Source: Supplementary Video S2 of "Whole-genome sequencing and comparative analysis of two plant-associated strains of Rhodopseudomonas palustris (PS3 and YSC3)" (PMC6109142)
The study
The authors sequence and compare the genomes of two strains of the purple non-sulfur phototrophic bacterium R. palustris isolated from Taiwanese paddy soils, PS3 (known from earlier work to promote plant growth) and YSC3 (known not to), with the sequenced strain CGA009 as reference. They also compare traits linked to root colonization, such as chemotaxis, cell motility and biofilm formation.

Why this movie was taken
It is one of three movies, one per strain (PS3, YSC3, CGA009), made to compare cell motility. This one shows strain YSC3, sampled from a culture broth incubated for 24 h. Single panel, one field of view. No fluorescent marker or stain is mentioned; the image looks like plain transmitted light, with bacteria dark on a grey background. The microscopy mode, magnification, scale and frame interval are not given, and no clock or scale bar is visible in the frames seen.

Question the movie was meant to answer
Do YSC3 cells move, and if so how, how fast, and what share of them?

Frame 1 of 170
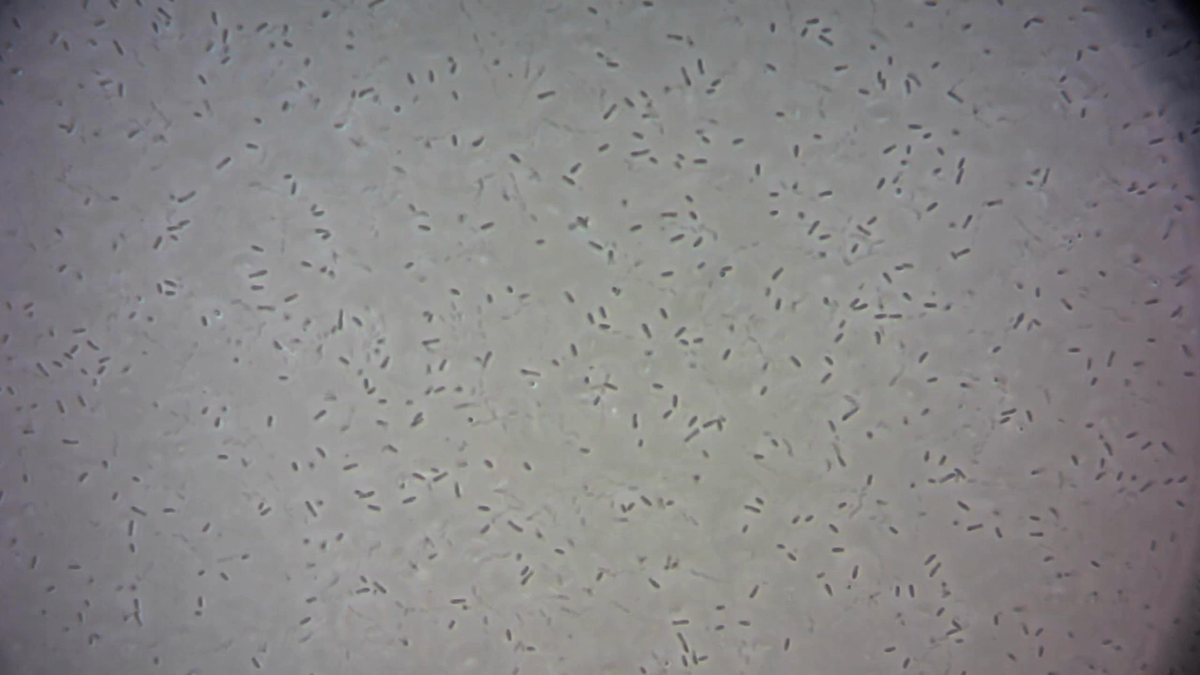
This is a wet mount of the purple phototrophic bacterium Rhodopseudomonas palustris, strain YSC3, after 24 h in broth, and the movie asks whether its cells swim, how, and how many do. R. palustris is known to grow by polar budding: a mother cell extends a tube from one pole and releases a smaller daughter, the swarmer, which carries a polar or subpolar flagellum. Ion flow through membrane motors turns that flagellum, and chemotaxis proteins bias the turning, while non-motile mothers can attach by an adhesive pole. A culture would therefore be expected to hold both swimmers and non-swimmers, a balance that bears on reaching and colonizing roots.

Here, the population consists mostly of separate, well-dispersed short rods pointing in all directions, so the cells are not bound into a biofilm or large aggregates. Lengths vary, and some rods are joined end to end or lie in V-shaped pairs, which are probably dividing cells, though chance contact is possible. Among the crisp rods are many faint, wavy streaks. These may be swimmers smeared during the exposure, but cells out of focus or video compression could contribute. Flagella are too thin to see here, and a single frame cannot establish motility; displacement in later frames must.

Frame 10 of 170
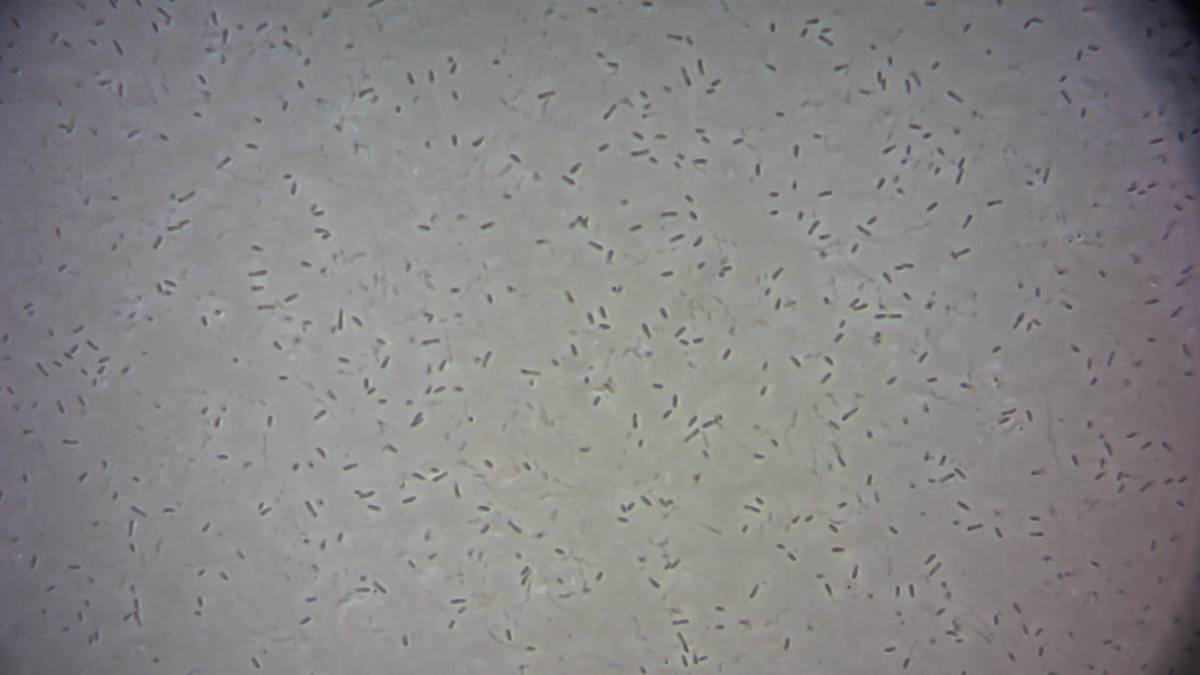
The population splits into two behaviours. Most of the crisp rods keep both position and orientation across these ten frames, so they are probably held against the glass, perhaps by an adhesive pole or simple surface contact. Among them, faint rods advance step by step along their own paths, each covering a little under one rod length whenever the image refreshes. That steady, cell-by-cell advance is swimming. Their varied directions and the fixed neighbours argue against bulk flow, and Brownian motion would not carry a cell on in one direction. The camera blends each refreshed image with earlier ones, so a swimmer's recent positions remain as a fading string: the wavy streaks are short histories of a path, not one-exposure smears, and swimmers look fainter than settled cells partly for this reason. The waviness could still include the body wobbling as it counter-rotates against its flagellum, as known in other swimming bacteria.

One swimmer circles in a loop a few rod lengths across at the right of the field, which fits flagellar swimming close to glass. Most close pairs of rods persist, so only some of the V shapes were swimmers caught beside a settled cell. Stationary cells need not lack flagella.

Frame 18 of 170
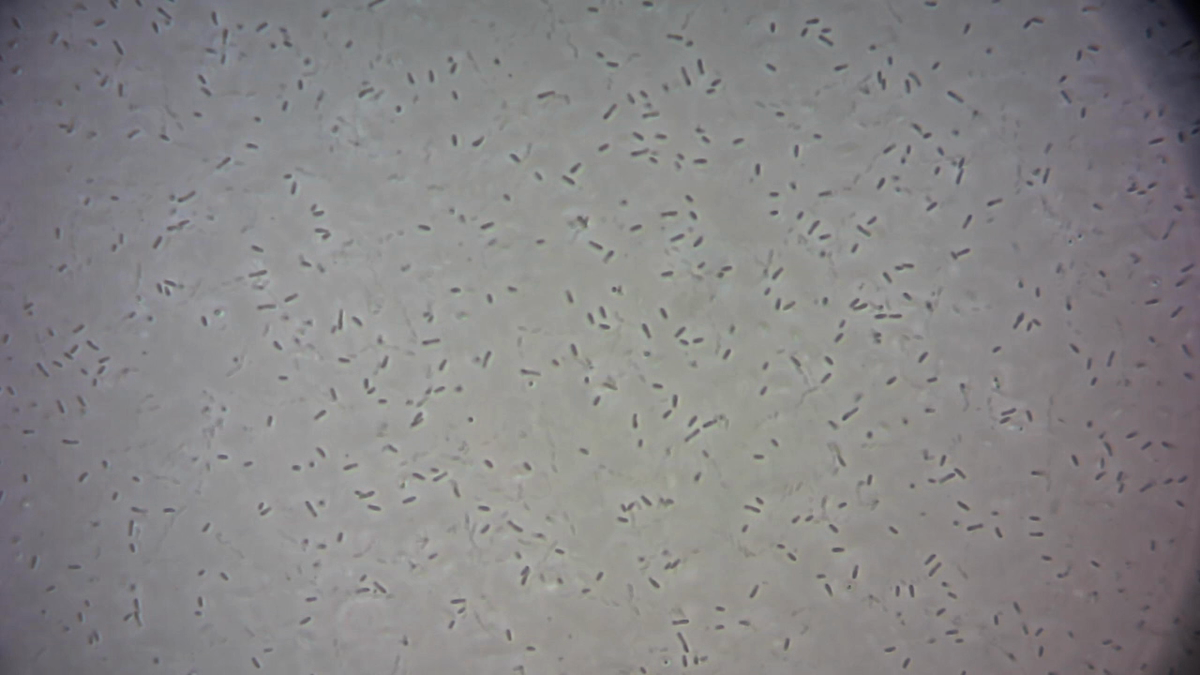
YSC3 keeps its two behaviours: most rods stay fixed in place and angle, while a motile minority swims between them. New wavy trails cross gaps that were empty before, in many directions, and old ones fade, which fits independent, flagellum-driven swimming rather than drift. A few rods also appear or disappear at isolated spots, so some cells may be exchanging between the glass and the fluid, though moving out of focus would look the same.

One cell near a small central cluster stays blurred in the same place because its body shifts around a fixed point from image to image. It is probably tethered or standing on one pole and pivoting, which would mean a working motor on an anchored cell; such a short cell turning this quickly is too coarsely sampled for its true rate or direction to be read.

The images refresh only about every second frame, and each keeps a fading copy of the last few positions. The length of a trail therefore shows a cell's recent path, and its speed has to be read from the step between refreshed images instead.

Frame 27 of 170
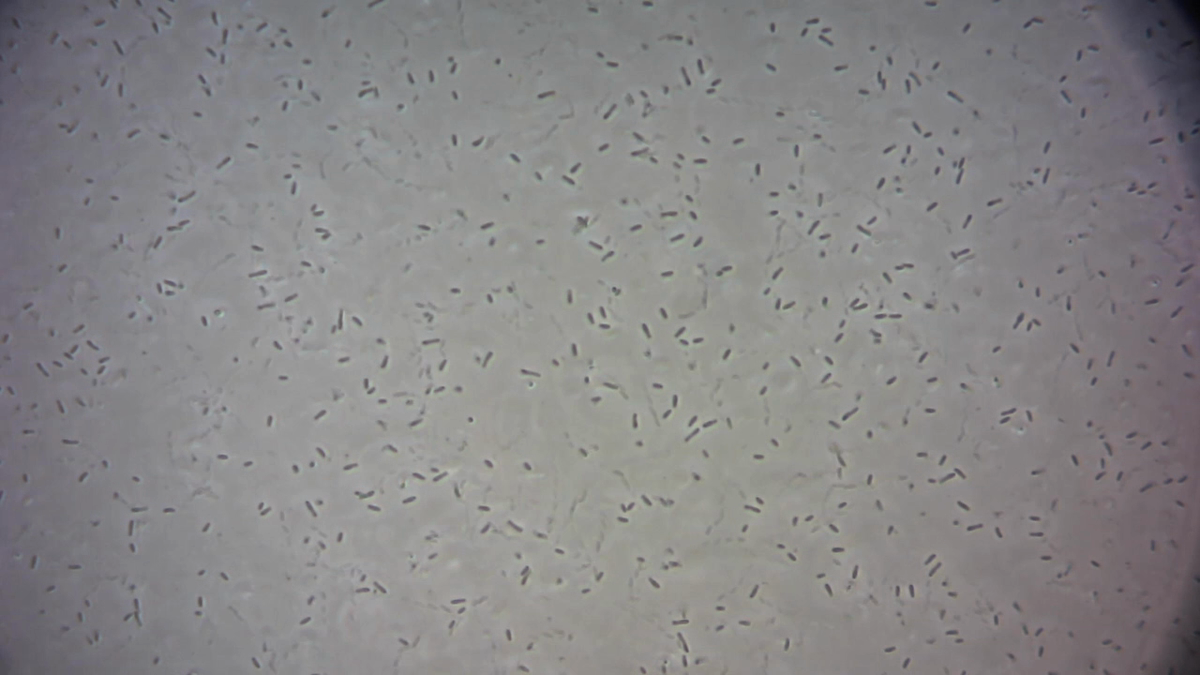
The motile minority of YSC3 keeps swimming while the settled majority stays put. Fixed rods hold the same positions and angles, even where trails pass close beside them. This fits firm surface contact, although swimmers may be passing at a slightly different depth. Fresh trails replace earlier ones throughout the field. Most swimmers follow smooth, gently bending paths, and where single cells can be followed the bends usually go the same way round. A shared handedness is what a rotating flagellum produces in cells swimming next to glass, as known in other flagellated bacteria (PMC5155295), so many of these swimmers are probably close to the surface. It does not show chemotactic steering, and a hooked trail may still be two crossing paths.

Not every settled cell is still. Low on the left, a rod beside a fixed neighbour starts to swing around one end, its body angle advancing in one direction from image to image. It is probably tethered by one pole and turned by its own flagellar motor, since Brownian motion would swing it back and forth.

A small, indistinct group on the left changes outline without moving away. Its members may be loosely attached cells turning in place, with swimmers passing through.

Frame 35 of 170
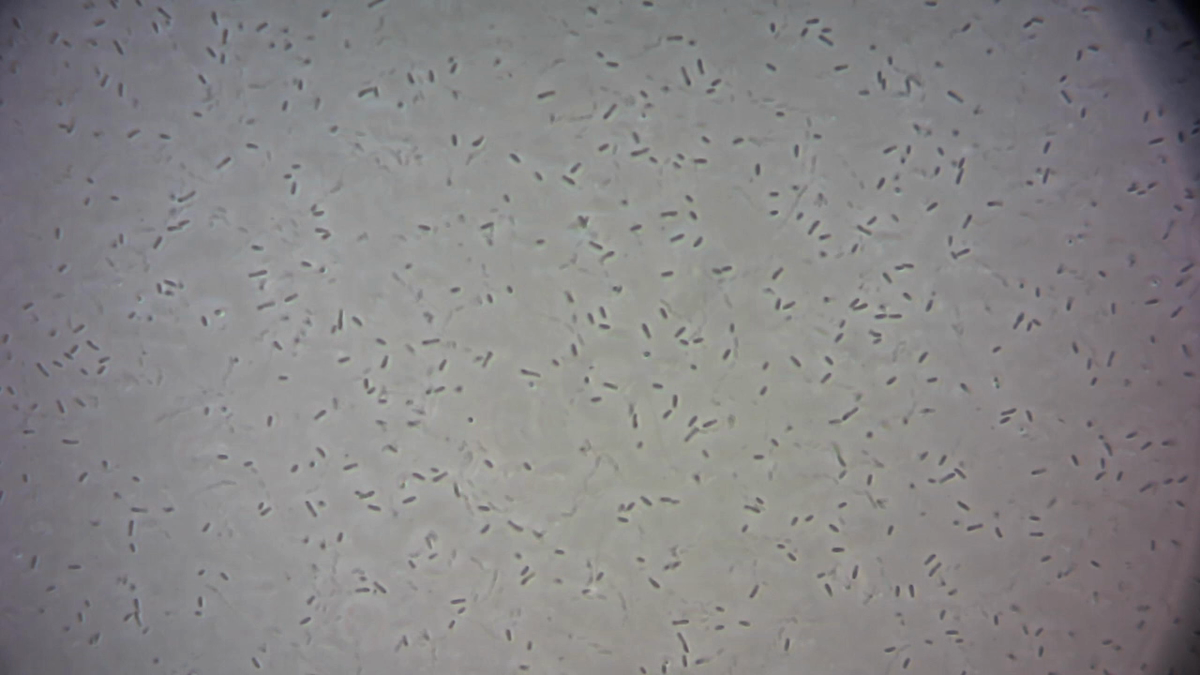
YSC3's swimmers keep crossing the field while the settled majority holds position and angle, with no sign over this interval that the settled rods are releasing together or that swimmers are accumulating. Old trails have gone, including the one in the central gap, and new ones run at varied angles. One long trail below centre curves between fixed rods, which fits a single cell on an arced path near the glass, though two overlapping swimmers would look alike.

The indistinct group on the left has largely lost its wispy outline, leaving two small, stationary cells, so much of its changing shape was probably swimmers passing them. The two could be short daughters or rods standing on end, held by one pole. The blurred cell beside the small central cluster remains in place and still shifts around its spot, so tethered pivoting remains likely. The rod low on the left that was swinging goes on turning the same way about its fixed end.

Swimmers advance by somewhat less than one rod length per refreshed image. Without a frame interval or scale bar this gives only a relative speed.

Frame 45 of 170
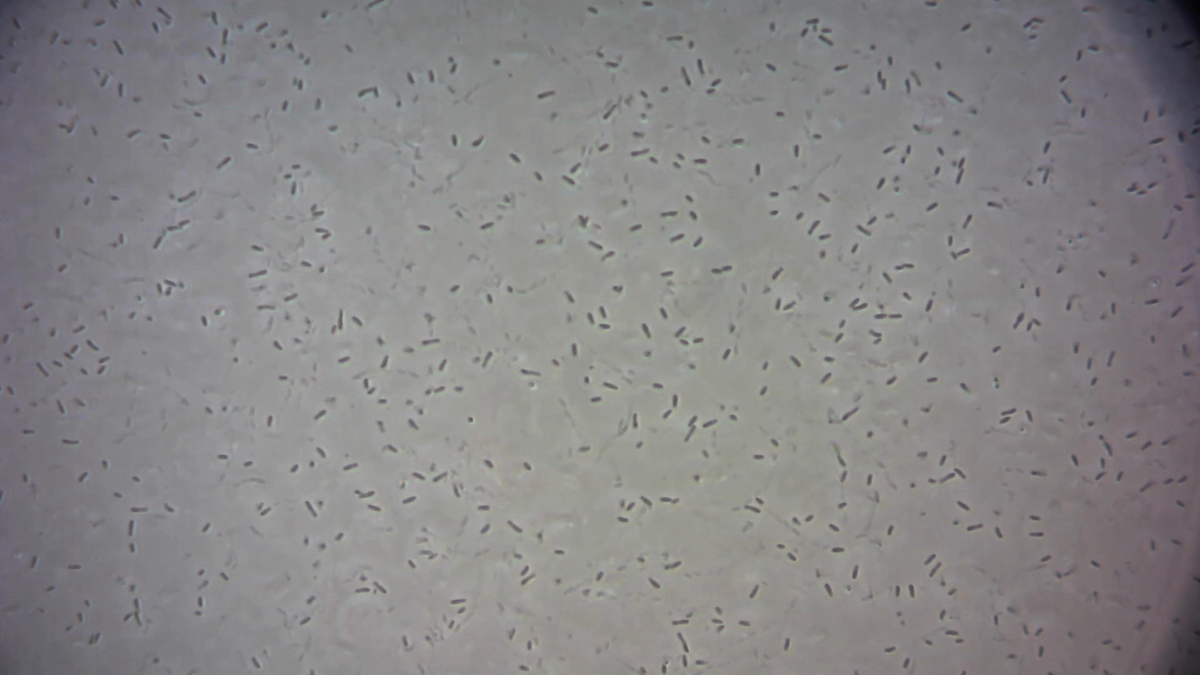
YSC3 stays in its mixed state over this interval: motile cells keep passing through the field while most settled rods stay put. The arced trail below centre has gone, and straighter or gently wavy ones now cross nearby gaps in differing directions, with no common heading that would suggest flow or collective chemotaxis. Around the two small stationary cells on the left, faint trails come and go while the cells remain in place, which supports passing swimmers.

The L-shaped pair above centre now shows as one rod with a faint smear beside it, so its partner may be moving beside it, or was a swimmer caught alongside. A short rod left of and above centre swings on its spot and then comes to rest at a fixed angle, as a cell would if its hold on the glass tightened or its motor stopped. I see no clear net settling or release.

Of the cells in focus, roughly a fifth to a third are swimming, depending on how strictly a swimmer is defined, and that share is steady so far. It needs caution: focus favours cells at the glass, swimmers at other depths are missed, and the fixed majority may not represent the whole broth.

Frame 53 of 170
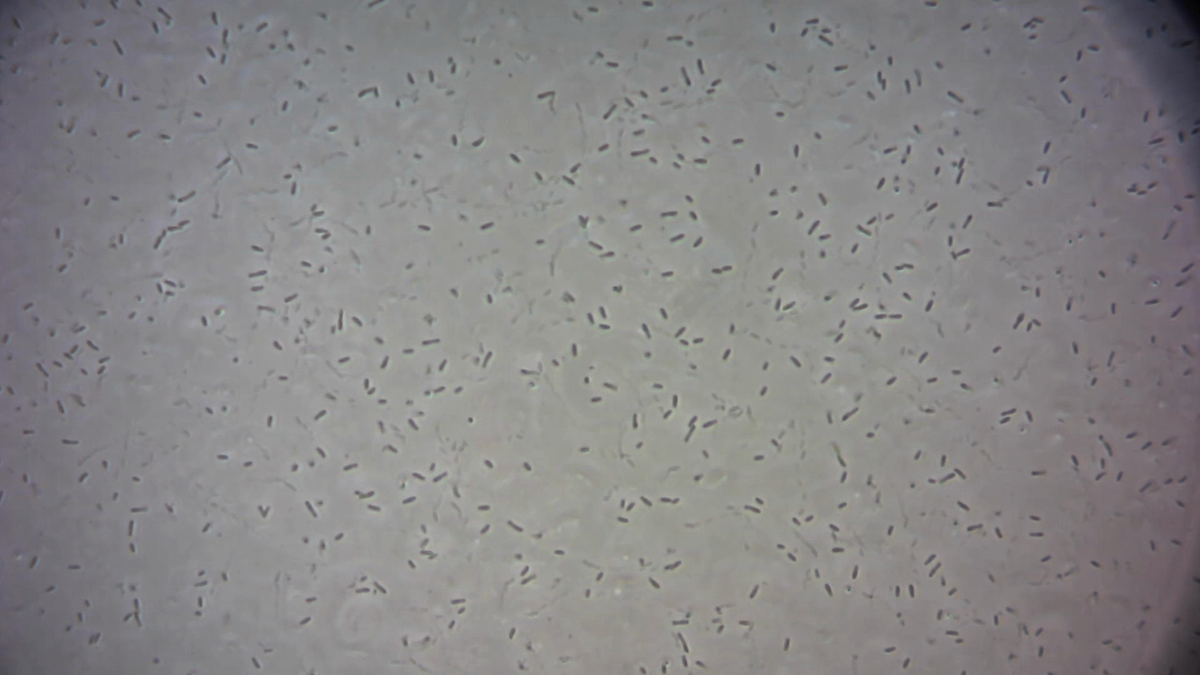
YSC3's swimmers keep working their way between settled cells. On the left, short wavy trails appear beside and among the rods and are then replaced by a longer one running away from a settled rod. That rod and its neighbours keep their positions and angles, so the trail probably marks a swimmer passing or briefly touching it, not a settled cell detaching. Elsewhere trails again run in mixed directions, with no shared heading.

The rod above centre again shows an angled arm. The rod itself stays fixed while a second cell beside it changes angle, so the arm is probably a neighbour that is loosely held or only passing. Beside the bright-edged cluster right of centre, a small rod loses its outline because it is turning on its spot: its angle differs from image to image, and the blended positions spread into a faint, ring-like smear. It is probably held at one end and pivoting. Its turns are irregular, so this cell could be driven by its motor or by Brownian motion. The rod low on the left is clearer, still swinging the same way about its fixed end, as expected of a tethered cell with a working motor.

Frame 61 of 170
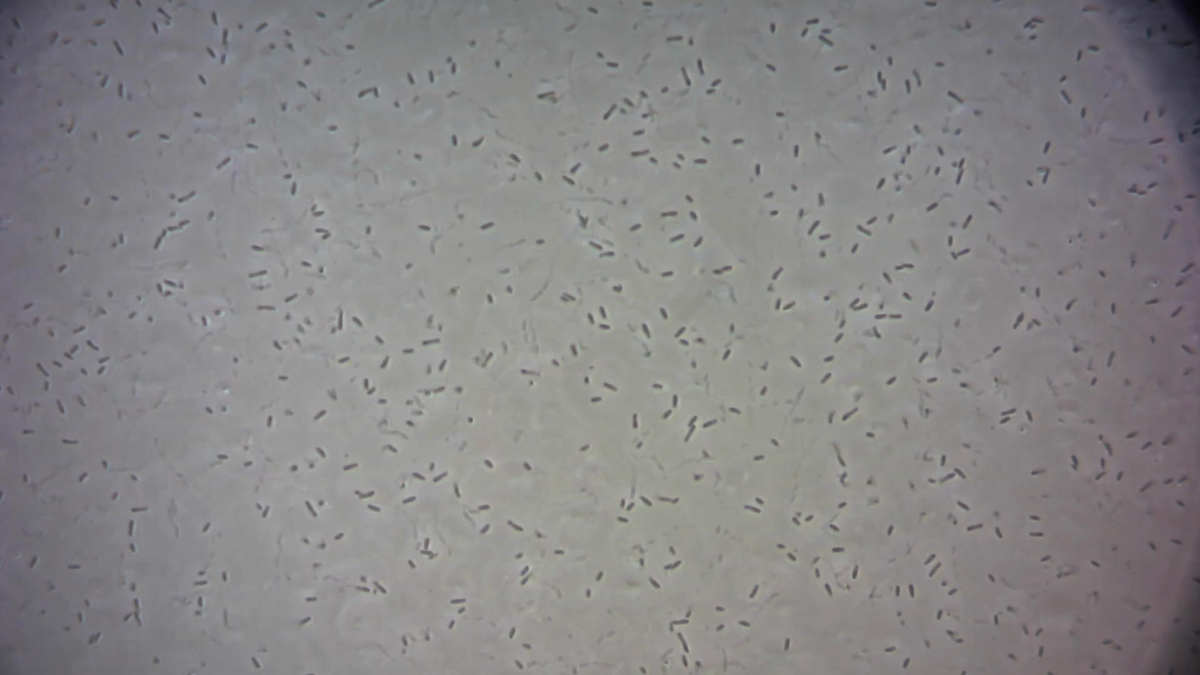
YSC3's swimmers go on moving through an otherwise settled population, and the settled cells show how little they are disturbed. On the left, the long trail running from a settled rod fades within a few frames while that rod keeps its place and angle, which strengthens the reading of a passing swimmer over a detaching cell. Fresh wavy trails replace the old ones elsewhere, again without a common direction.

Beside the cluster right of centre, the faint ring has gone and a small rod lies at the same spot, still changing angle between images. The same cell was therefore probably held there throughout, pivoting on one end; whether its own motor drives the swings is unresolved. Above centre, the fixed rod keeps its place while a neighbouring cell stays close but shifts, so the angled arm came from that neighbour, not from the rod bending or swinging. I see no net shift between settled and swimming cells.

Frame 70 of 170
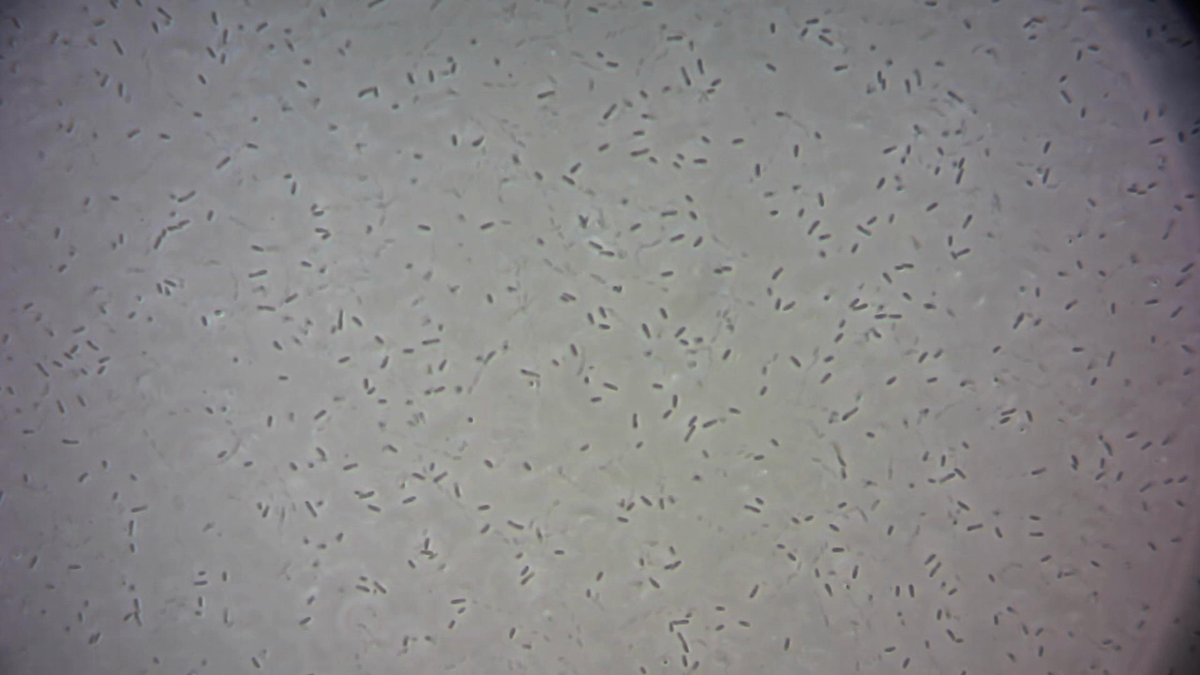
YSC3 stays split between settled and swimming cells, with no clear net exchange between them over this interval. On the left, swimmers leave new faint trails among rods that keep their positions and angles. A curved trail low in that area bends close to a settled rod and persists for several frames, which could be a swimmer turning along the glass or the swept path of a held cell. Close by, the tethered rod low on the left swings on from upright toward level in the same sense as before. So steady a rotation about one fixed end points to a flagellar motor turning a cell whose filament or pole is stuck, rather than to Brownian motion.

A short end-to-end chain of rods on the left holds its arrangement throughout. Its members are probably incompletely separated siblings or cells stuck pole to pole. Rods that merely settled in line remain possible, since no budding tube can be resolved.

Some trails near the centre look broken into short segments. Each segment is an earlier position of the same swimmer left by the blending, a little under one rod length apart, and small changes of angle between segments give the zigzag look. They show the cell's steps, but not its flagellar rotation.

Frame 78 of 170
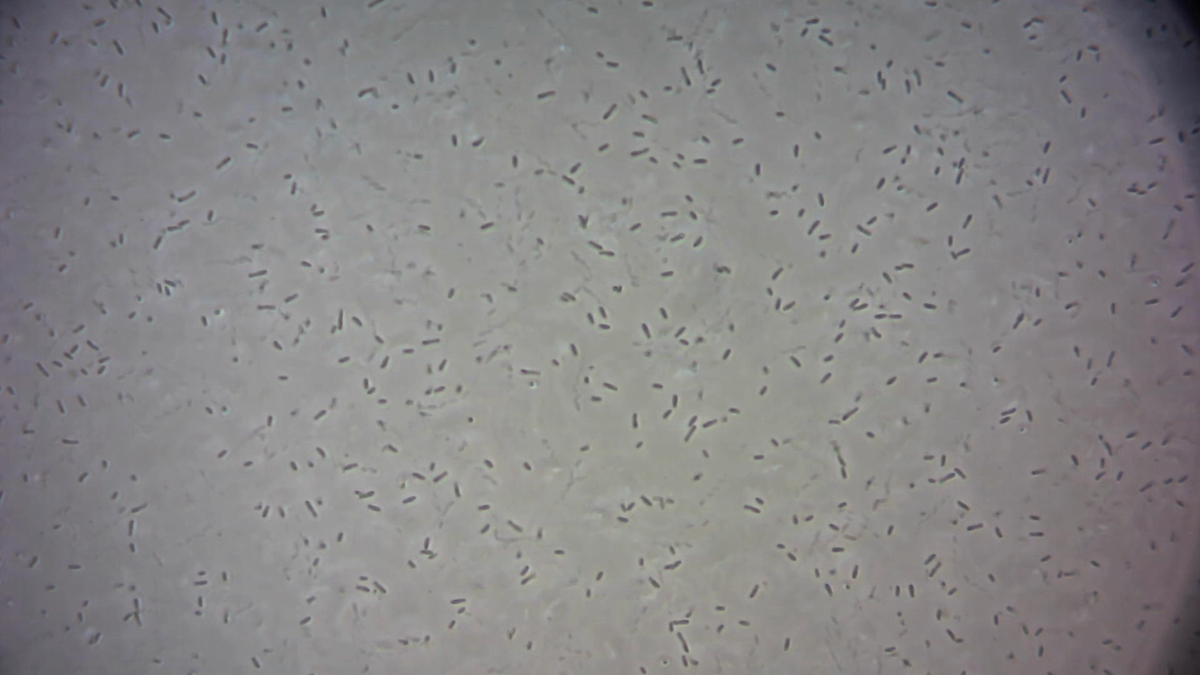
YSC3's motile minority keeps swimming past a settled majority that shows no clear net release or attachment. On the left, the curved trail near a settled rod fades within a few frames, leaving that rod at the same place and angle. The trail therefore probably marks a passing swimmer, with no sign that the rod detached or was dragged, though whether it turned along the glass remains open. New faint trails then appear higher up, between other fixed rods, again without a shared heading.

The end-to-end chain still holds its shape, supporting a lasting connection or firm attachment of each member.

Not every wavy shape is a swimmer: right of and below centre, a long, bent, dark form stays in place throughout while fainter trails around it are replaced. It is probably two or more cells joined or lying end to end, perhaps one wobbling. Counting such forms as swimmers would overstate the motile share.

